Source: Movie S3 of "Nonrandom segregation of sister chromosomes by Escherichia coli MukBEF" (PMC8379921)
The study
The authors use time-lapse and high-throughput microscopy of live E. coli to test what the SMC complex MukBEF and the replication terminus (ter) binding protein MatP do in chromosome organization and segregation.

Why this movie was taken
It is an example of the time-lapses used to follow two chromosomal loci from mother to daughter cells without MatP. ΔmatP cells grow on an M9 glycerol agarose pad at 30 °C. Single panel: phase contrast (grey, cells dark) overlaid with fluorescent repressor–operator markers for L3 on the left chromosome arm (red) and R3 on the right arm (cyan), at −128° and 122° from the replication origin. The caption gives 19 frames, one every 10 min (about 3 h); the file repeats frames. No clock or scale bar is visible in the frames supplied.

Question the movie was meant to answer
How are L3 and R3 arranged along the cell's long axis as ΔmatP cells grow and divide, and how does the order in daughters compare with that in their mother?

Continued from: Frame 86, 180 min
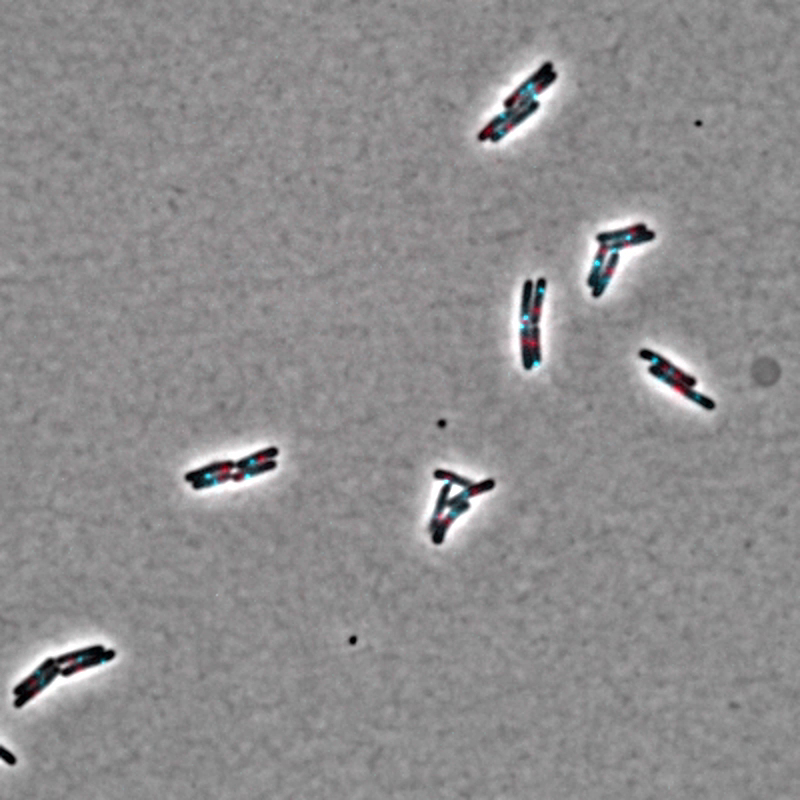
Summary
*E. coli* copies its circular chromosome from origin to ter, then separates the sisters along the cell before dividing. In wild type, MatP restrains ter, and MukBEF, kept away from ter, helps arrange the arms. Here, without MatP, growth, replication and division continue, but the order of the ter-flanking loci L3 and R3 is unstable.

At 0 min, at least four of seven cells alternate left and right loci (translational order), while one constricting cell is a mirror. Six cells divide by 32 min, and one daughter has already flipped its order. At least three more flip between 42 and 64 min. The initially short cell resolves two R3 foci by about 75 min and a second L3 by 85 min. It reads clearly L3-R3-L3-R3 at 106 min and has divided with that order by 116 min. Replicated loci separate in the other daughters mostly from 64 to 138 min, giving alternating order in most. A second wave of divisions runs from about 148 to 180 min, mostly translational, with mirrors in the second and farther pairs and probably, by 180 min, the leftmost pair. The file holds 18 distinct images, so if they are strictly 10 min apart the labelled times run about 6% long.

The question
Partly. Without MatP, L3 and R3 mostly alternate along late-cycle cells, but mirrors occur: L3 faces the septum at 0–11 min, R3 in the uppermost pair at 32 min, and L3 again from 138 min in the farther pair. Daughters usually receive the order their mother built, clearest at 106–116 min. They do not reliably keep it: flips appear at 21, 53 and 64 min, one half-cell changes around septation by 148 min, and probably more follow by 180 min. The uppermost mirrored sisters each build alternating order by 116–127 min. Order is therefore rebuilt each cycle rather than strictly inherited. In the companion wild-type film, ten daughters in five pairs examined by eye kept their order from birth until about when the loci duplicated, with no clear flip like those here; L3-facing mirrors nevertheless occurred there too. The contrast therefore lies in maintenance of order in newborn cells, not in mirrors as such. Few cells, crowded pairs and a 10 min interval prevent rates.

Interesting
1. R3 usually resolves before L3. The gap is about 10 min in the short cell and about 20 min in the lower daughter of the first pair to part. R3 is only about 6° nearer the origin, so a few minutes would be expected at typical fork speeds. Longer cohesion of L3 sisters or a slower left fork could explain the excess. The farther pair's upper daughter is an exception, probably showing two L3 foci by 116 min. Confidence: moderate. Test: image a replisome marker with both loci, swap the arrays, and alter topoisomerase IV activity.

2. Sisters can end differently. In the farther pair, the upper cell holds both L3 copies between its R3 foci and becomes a mirror by 138 min, while the lower sends L3 past R3 and becomes translational by 159 min. Final L3 capture may be partly random. Confidence: moderate in the divergence, low in the cause. Test: score many sister pairs with faster imaging and an origin marker.

3. Whole-order swaps take one interval or less, often while each locus is still a single focus. Local movement of ter-proximal DNA would explain this, but MatP only marginally limited ter mobility in other work, acting mainly on the pairing of replicated ter sisters [PMC7394560]. Loss of an anchor for chromosome orientation is therefore as plausible as looser DNA. Septal DNA pumping or nucleoid relaxation could add to shifts around division. Confidence: low. Test: add an origin marker to separate local swaps from rotation, and compare FtsK-translocase mutants.

